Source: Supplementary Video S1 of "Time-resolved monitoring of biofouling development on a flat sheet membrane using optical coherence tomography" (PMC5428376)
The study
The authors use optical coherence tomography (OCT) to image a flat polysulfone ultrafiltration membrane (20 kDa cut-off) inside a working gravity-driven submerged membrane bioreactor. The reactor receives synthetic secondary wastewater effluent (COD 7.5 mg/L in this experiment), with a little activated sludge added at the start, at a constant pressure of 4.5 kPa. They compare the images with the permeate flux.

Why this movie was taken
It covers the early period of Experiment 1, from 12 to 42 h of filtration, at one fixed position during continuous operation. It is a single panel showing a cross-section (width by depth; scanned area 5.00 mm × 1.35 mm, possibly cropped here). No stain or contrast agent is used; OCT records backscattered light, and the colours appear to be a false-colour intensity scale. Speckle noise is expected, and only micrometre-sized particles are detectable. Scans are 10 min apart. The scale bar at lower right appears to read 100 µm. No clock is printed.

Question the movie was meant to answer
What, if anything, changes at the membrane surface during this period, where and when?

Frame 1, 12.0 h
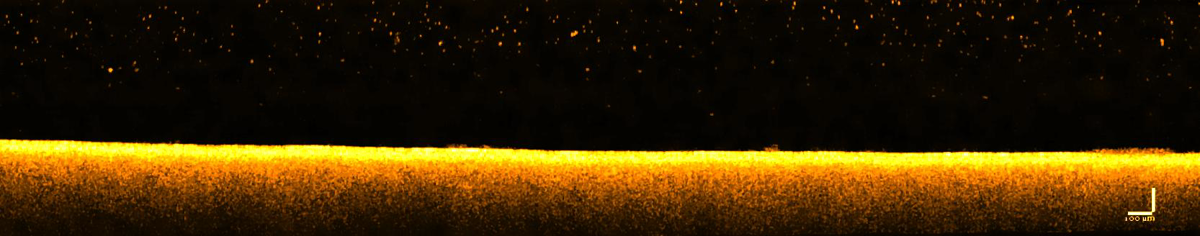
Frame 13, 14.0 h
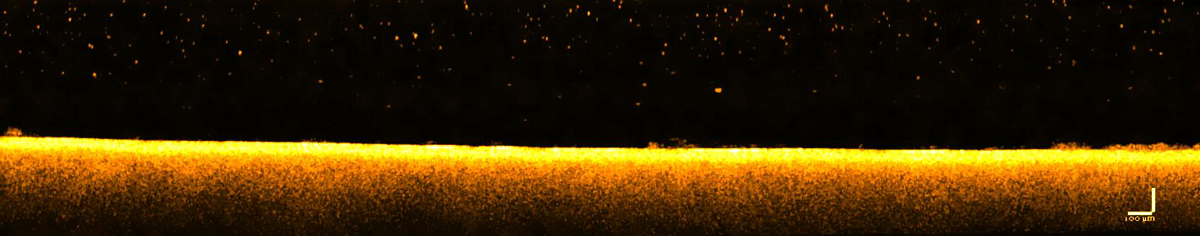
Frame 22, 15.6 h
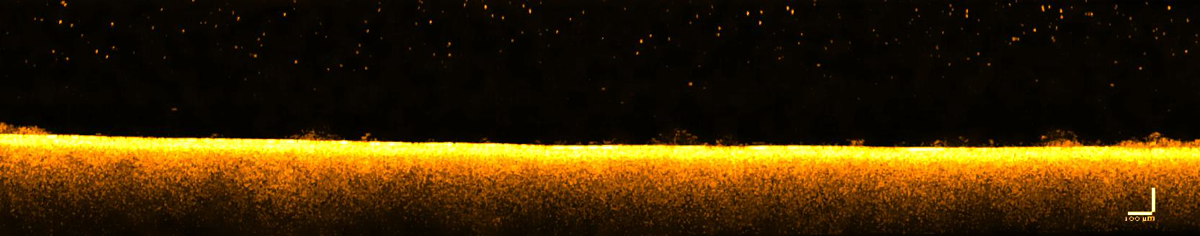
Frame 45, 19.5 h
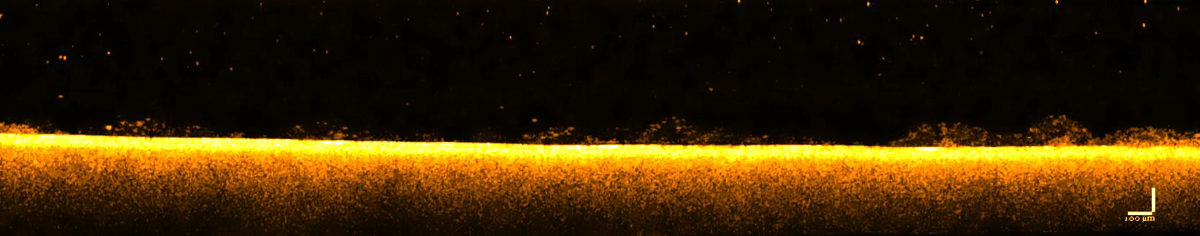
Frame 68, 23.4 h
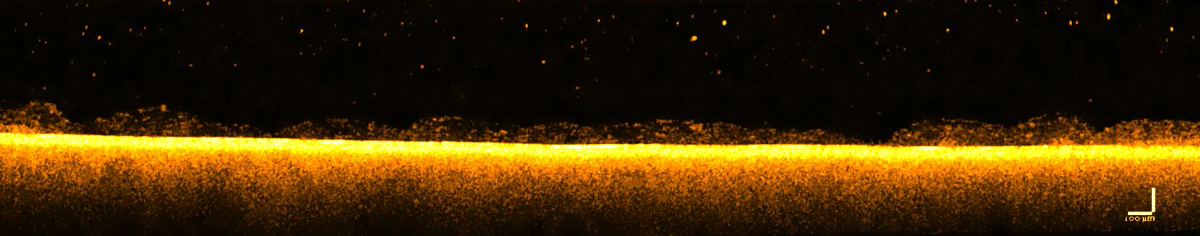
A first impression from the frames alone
The membrane moves toward the scanner, holds still, then sinks away, and the moves coincide with the loss of repeating texture. Seen by eye in the close-ups: the membrane surface under the oldest deposit rises by very roughly 30 µm from 12 to 17 h, stays level from about 17 to 26.5 h, then sinks by roughly 50 µm until about 38 h and levels off (vertical scale assumed from the scale bar). These periods match those in which the membrane's fine texture does or does not repeat between scans. The opposite edge appears to move the same way, with a slight change of tilt. Inference: real mechanical movement of the membrane, not only random scan jitter, explains the slipping slice. The second movement starts as biofilm cover becomes continuous. A changing load on a flexible membrane, as flow resistance rises, is therefore possible, but water-level change, temperature or stage drift are simpler causes.

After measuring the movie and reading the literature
The "fixed" biofilm slice slid away and back
In the first 18 hours of this one biofilm movie the scanned slice was not fixed: it slid sideways across the membrane and then back through the same places, so most of the membrane's apparent rise and first fall looks like a tilted surface passing under a drifting scanner, not the membrane bending.

No rigid reference, 3-D volume or temperature log exists here, so the cause of the motion is inferred; what moved relative to what is also unknown. The retracing itself is measured, in one movie, for 12 to 29.6 h.

The movie was meant to show biofilm arriving on one fixed line of a filtration membrane. The first reader saw the membrane rise, hold and sink, with its fine texture changing during the moves. That is right: the surface rises about 36 µm from 12 to 17.1 h, stays near level to 26.5 h with a small dip, then falls 40-45 µm by 38 h, and texture repeats best while height is steady. "Holds still" is too strong, since texture still drifts on the plateau.

The texture comes back. From 27.3 to 29.6 h, 15 of 15 scans match a scan from 12 to 15.6 h, in exact reverse order; none of 9,271 comparison pairs beyond that time reaches the threshold. Separate thirds of the image choose the same partners in 9 of 9 tests. The scan line therefore left its place and returned. Using texture size as a ruler, it went about 280 µm, good to perhaps 30-50%.

Height mostly follows place. At revisited slices it returns within 3.5 µm rms and the surface curve returns too; place explains 96% of height variance to 29.6 h, flux 29%. The simplest reading is a membrane tilted about 6 degrees under a drifting scanner; a coupled two-axis motion would also fit.

Some measurements speak against a pure sliding account. In the return leg the membrane is slightly higher in 22 of 22 matches, by up to 7 µm, increasingly so with flux loss; over all 235 matched pairs that relation reverses. Small bending or axial drift is thus not excluded. Place explains the plateau dip poorly. Biofilm outlines failed as a second place marker. After 29.6 h, 0 of 73 frames are revisits, so the later sinking has no test.

The second movie of the same experiment drifts 1-2 px in height with no return, though slow sliding there is not excluded. The paper calls the position fixed and describes no registration.

For biology this is a caution: clumps appearing or vanishing while the slice moves may have slid into view. Net growth survives: at 5 of 5 revisited places coverage rose from 3-24% to 100%. Speckle tracking and the need for micrometre positioning are known. This is instrument drift, an artefact with a useful built-in check.

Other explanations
1. Membrane bending as fouling load changes, as MAIN cause of 12-29.6 h: about 6%. For: after 26.5 h height and flux fall together (rho 0.98), two trending series; the 22-of-22 residue above. Against: 12-17 h has the opposite sign (rho -1.0); at the same slice flux fell from about 15 to 9.4 LMH and biofilm grew from 3 to 80 µm but height changed by at most 7 µm; axial bending alone cannot swap the texture and bring it back. As a MINOR part, up to about 7 µm, it is not excluded. For frames 106-178 it cannot be told.
2. Reversible axial plus sideways motion of probe or module (sag, thermal tilt): about 25% as a substantial contributor; also instrumental, and not separable from a tilted surface by these data.
3. Water level: very unlikely (<2%). The probe is drawn beside the tank looking sideways and head is regulated; shift of the tank by water load is untested.
4. Random jitter or texture altered by fouling: excluded for 12-29.6 h by ordered return.
5. Duplicate or spliced frames: excluded for the matched pairs viewed; same membrane texture, different biofilm (4 pairs).
6. One disturbance behind both the 21-22 h height recovery/slice reversal and the flux jump at about 22 h: about 25%; n = 1 coincidence.

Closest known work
Nearest opened: PMC8884237 (passages) uses OCT speckle decorrelation to measure out-of-plane probe motion. Same physics and ruler; there the motion is a deliberate hand sweep. Left as new: only that this published time-lapse drifted unnoticed and retraced its slice.
PMC7113294 (passages opened): robotic biofilm OCT with a Ganymede/LSM03; says positioning must be within the 8 µm optical resolution and tests it (75% of moves within 8.6 µm). Same concern; tests repositioning, not drift in a time-lapse.
PMC10141615 (opened; search for displacement, drift, deform gave no match).
PMC12943706 (passages opened): OCT fouling segmentation; the returned passages do not concern drift.
PMC11355451 (abstract only): time-lapse drift correction in cell microscopy.
My 8 searches did not find a biofilm OCT time-lapse shown to retrace its slice; paywalled work was not reachable.

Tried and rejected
Load-driven bending as main cause to 29.6 h: rejected; a residue up to about 7 µm is kept open (22 of 22 in one direction). Random jitter: rejected by ordered retracing. In-plane sliding as the cause of lost texture: best sideways shifts at the listed matched pairs are 0 to -3 px. Bias from flattening or biofilm cover: deep band and thirds agree. Biofilm outline as a second place marker: came out against, outlines on the plateau correlate no better at matched (0.58, n 125) than unmatched slices (0.67, n 225); possibly because clumps are wide and change shape, untested. Flux-height correlation changes sign; flux was read by eye from Fig. 1. A check returned nothing and was redone as 30 and 31. My coverage/thickness threshold is not the authors'; my values run below their coverage early and above their thickness late.

